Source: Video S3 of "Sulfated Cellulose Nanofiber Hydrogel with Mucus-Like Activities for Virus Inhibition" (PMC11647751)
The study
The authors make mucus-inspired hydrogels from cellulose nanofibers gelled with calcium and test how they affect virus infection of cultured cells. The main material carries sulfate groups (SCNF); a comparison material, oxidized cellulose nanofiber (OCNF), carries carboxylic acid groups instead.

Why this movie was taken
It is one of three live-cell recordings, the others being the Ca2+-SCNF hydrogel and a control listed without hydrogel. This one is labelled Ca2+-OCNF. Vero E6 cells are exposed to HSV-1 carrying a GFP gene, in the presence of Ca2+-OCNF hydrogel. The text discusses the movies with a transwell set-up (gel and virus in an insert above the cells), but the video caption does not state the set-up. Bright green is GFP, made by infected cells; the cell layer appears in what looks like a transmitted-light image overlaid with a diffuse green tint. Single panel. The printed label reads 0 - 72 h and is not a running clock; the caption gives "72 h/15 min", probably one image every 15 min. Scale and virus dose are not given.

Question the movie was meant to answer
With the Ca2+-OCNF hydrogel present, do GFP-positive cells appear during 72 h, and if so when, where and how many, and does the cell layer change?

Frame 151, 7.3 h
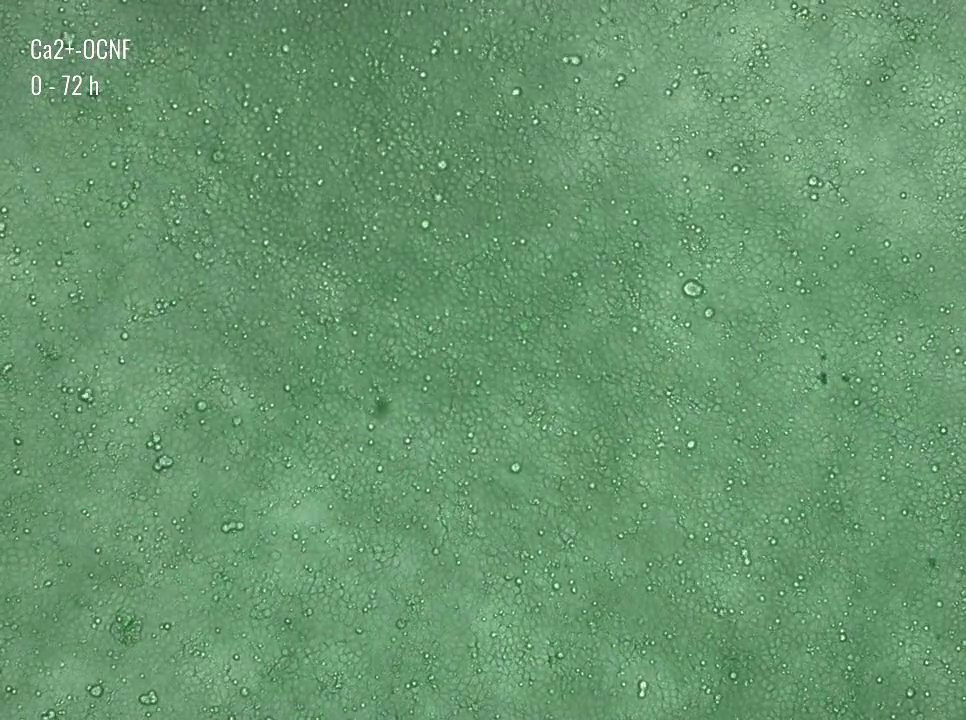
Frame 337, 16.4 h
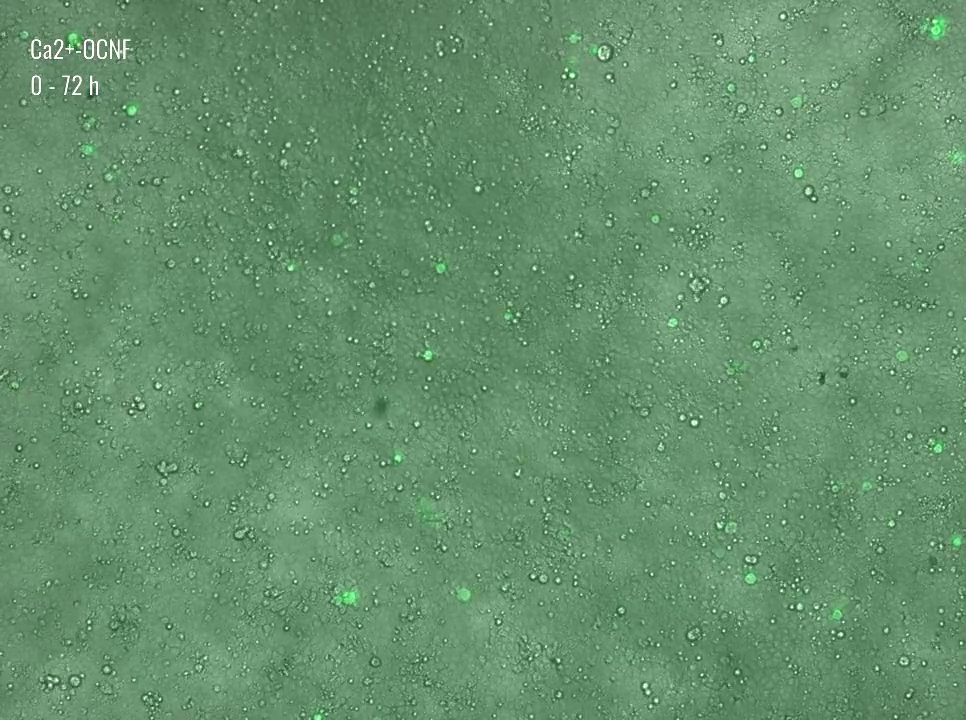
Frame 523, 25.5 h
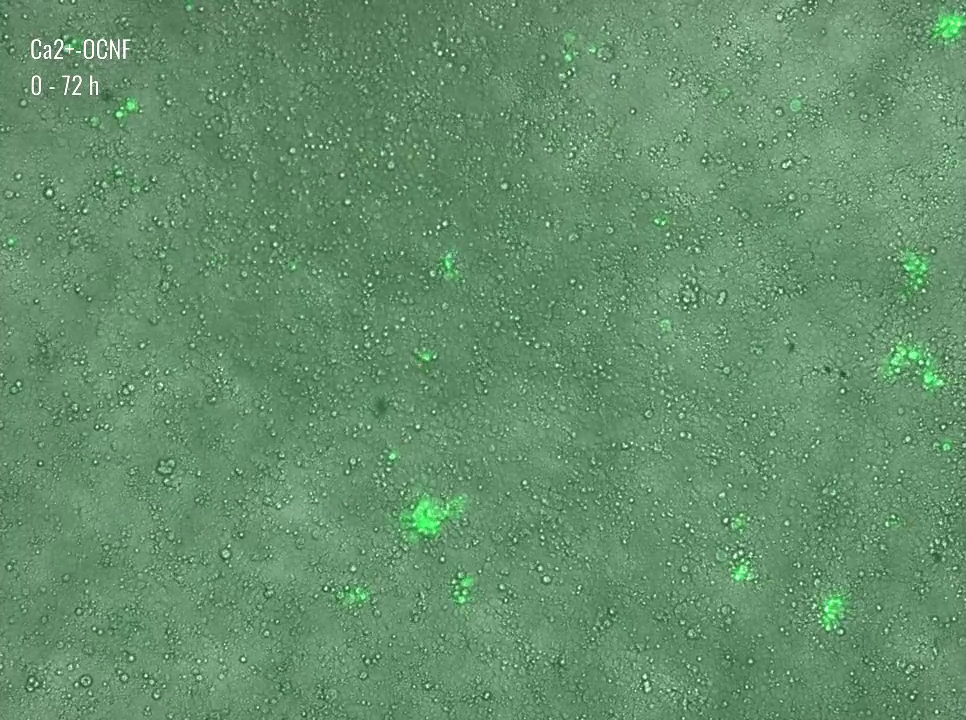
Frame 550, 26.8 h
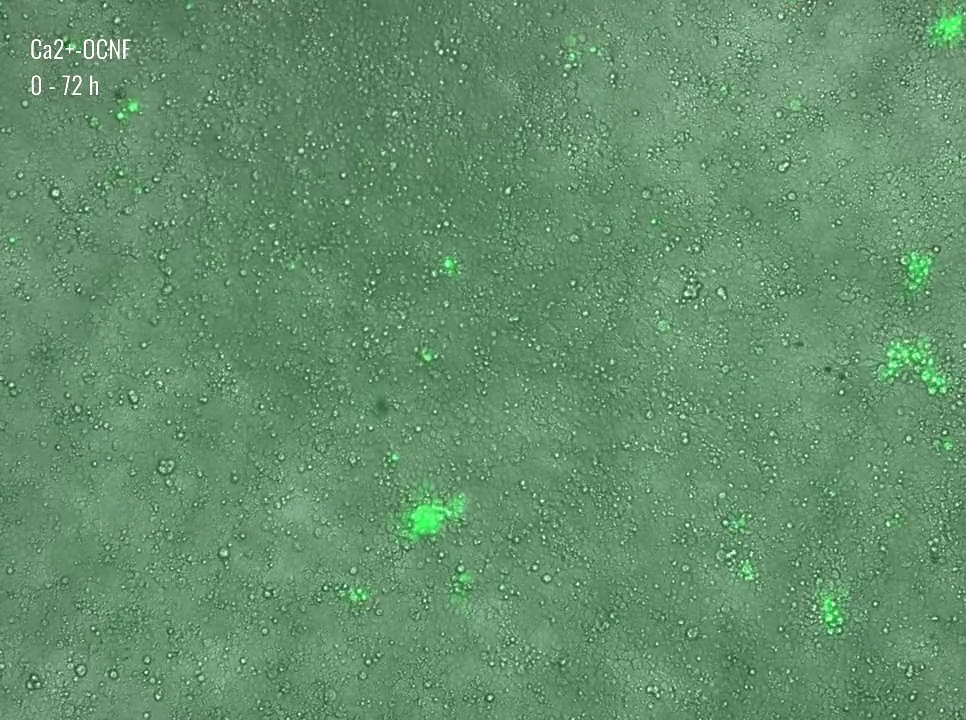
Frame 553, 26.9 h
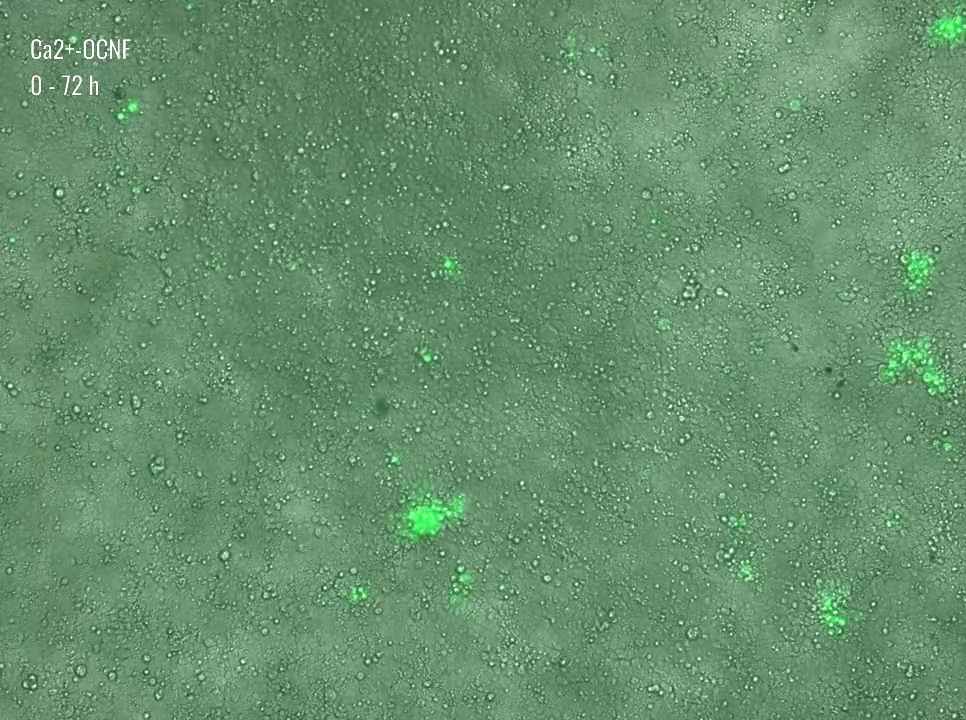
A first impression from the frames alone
The central plaque appears as a faint patch of many cells with no obvious bright founder. Seen: at 14.4 h the site shows no clear GFP-positive cell, although single positive cells lie to either side. At 16.4 h a faint, diffuse patch is present, and by 18.5 h it is several cells wide with fairly even weak signal. It is bright and multi-lobed by 20.5-22.6 h and becomes the main central plaque. Known: spread from one founder should normally show an older, brighter or rounded centre. Inference: several adjacent cells may have been infected together by a virus aggregate, virus on gel or cell debris, or a burst of progeny from a nearby early cell. A very dim founder, or a fusing group, is also possible. Delivery of virus in clumps would matter for a gel meant to trap single particles.

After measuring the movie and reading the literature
Central plaque had a dim founder after all
The patch of infected cells that seemed to appear all at once began as one faint green spot about 3-4 hours earlier, and the cells around it then lit up from the inside out, as in an ordinary herpes plaque.

The claim was that the central plaque in the Ca2+-OCNF movie began as a patch of many cells with no founder, hinting at virus arriving in clumps. The patch is real; the missing founder is not. The decisive test of clonality, two virus colours, cannot be run on this file.

Green excess shows a small focus at the site from about 12 h. From 13 to 15 h it stays alone at 15-17 units over a background near zero, with one local peak, a few pixels from the later plaque centre. It is visible by eye when enlarged. It was overlooked because it is dimmer and broader than most: peak 17 against a median of 25, area 138 against 91 px. Neighbours then turn on outward, at about 15-16, 16-18 and 18-22 h. This is largely the outcome the first reader said would refute the idea. Drift is negligible.

The gel-free control has a close match. A dim cell at (306, 407) appears at about 10 h, and at 15-16.5 h several faint neighbours light up around it; at 26 h it is that field's largest plaque. New positive cells followed a founder at 7 of 8 control foci and 10 of 11 OCNF foci. So a faint cluster around a founder does not need gel. In the SCNF movie 0 of 2 early foci formed a plaque, so it gives no test.

Several results go against a simple reading. The lag here, about 4 h, is the shortest of 17 foci at two thresholds (others 5.3-14.2 h), though not at a third, and the second wave at 18.5 h is the largest of 19 (1174 px; next 537). Onset rises with distance at 19 of 19 foci, but sites were picked for an early centre, so that is partly built in, and one control focus is weak. Brightness did not predict growth. A late or weak GFP signal in a productive founder would fit (inference). So would two or more touching cells seeded together: onset in Vero cells infected together varies by more than 3 h (PMC5671993), and aggregates can seed mixed plaques in another virus (PMC5350468).

The parts of the paper read do not discuss plaque origin. Its note "The infected cells appeared" starts at 17.1 h beside this patch, after 32 foci were detectable at 13.4 h. Inside-out HSV-1 plaque growth in Vero is already described (PMC8310316). Seen: an earlier focus and outward order at this site. Untested: one virus or several, and the route of spread. Low interest.

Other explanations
1. Several adjacent cells infected together (aggregate, or virus on gel or debris) with staggered GFP onset: about 14%. For: shortest lag at two of three thresholds, largest second wave, broad dim focus, and published onset spread of more than 3 h among Vero cells infected together (PMC5671993). Against: about 3 h as a single focus with one local peak, the centred outward order, and a similar picture without gel. Not excluded; the mixed-colour test is missing.
2. Progeny burst from a nearby early cell: about 3%. The nearest isolated focus is about 65 px away and the two flanking cells below about 85-110 px, with no bridge, and the patch grows around its own focus.
3. Fusing group: about 3%. No membrane marker. By 18.5-21 h there are separate bright bodies, as in the control.
4. Codec artefact making the early focus: unlikely, since it persists for dozens of frames and is visible by eye. Blocky chroma does blur outline and onset.
5. Chance overlap: 32 foci put about 6% of the field within 20 px of one (inference); unlikely given the centring, not excluded.

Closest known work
Nearest: PMC8310316 (opened), live imaging of HSV-1 plaques in Vero, including a GFP virus; first cells form the core, newer infections arise radially. Same: cell line, virus, inside-out order. Differs: no gel, and founder dimness is not discussed. Left as new: only that this one founder was dim, with a short lag; not a new kind of event.
PMC5671993 (opened): fluorescence onset varies by more than 3 h between Vero cells infected together; supports rival 1.
PMC12153267 (opened): progeny starts only above a late-protein threshold, with strong heterogeneity; late reporter in HeLa, so it does not settle a dim productive founder.
PMC5350468 (opened): 5-7% of poliovirus plaques have more than one parent, attributed to aggregates; different virus.
PMC10901367 (opened): single-cell HSV-1 kinetics, earlier onset at higher dose.
PMC4587671 (not opened, abstract only): scoring of clonal virus spread from images.

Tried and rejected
- Founder brightness as predictor of plaque size: no significant relation in either movie.
- Drift: about 1 px or less.
- Signal before 11.7 h: not clearly above background, limited by the codec.
- "Shortest lag" at every threshold: failed at 10 units, where focus (916, 265) is shorter.
- Outward gradient as a decisive test: partly built in by site choice; weakest at control (819, 398), 0.43, where the middle ring is not later than the core (17.7 against 18.0 h).
- Universal spread: 1 of 11 OCNF and 1 of 8 control foci reached no 40 px of new area.
- SCNF: two foci at 13.4-26.7 h, none detected at 31.1 h, no plaque around either.
Site lists were chosen by hand, areas depend on a 10-unit threshold and blocky chroma, and each condition is one field.

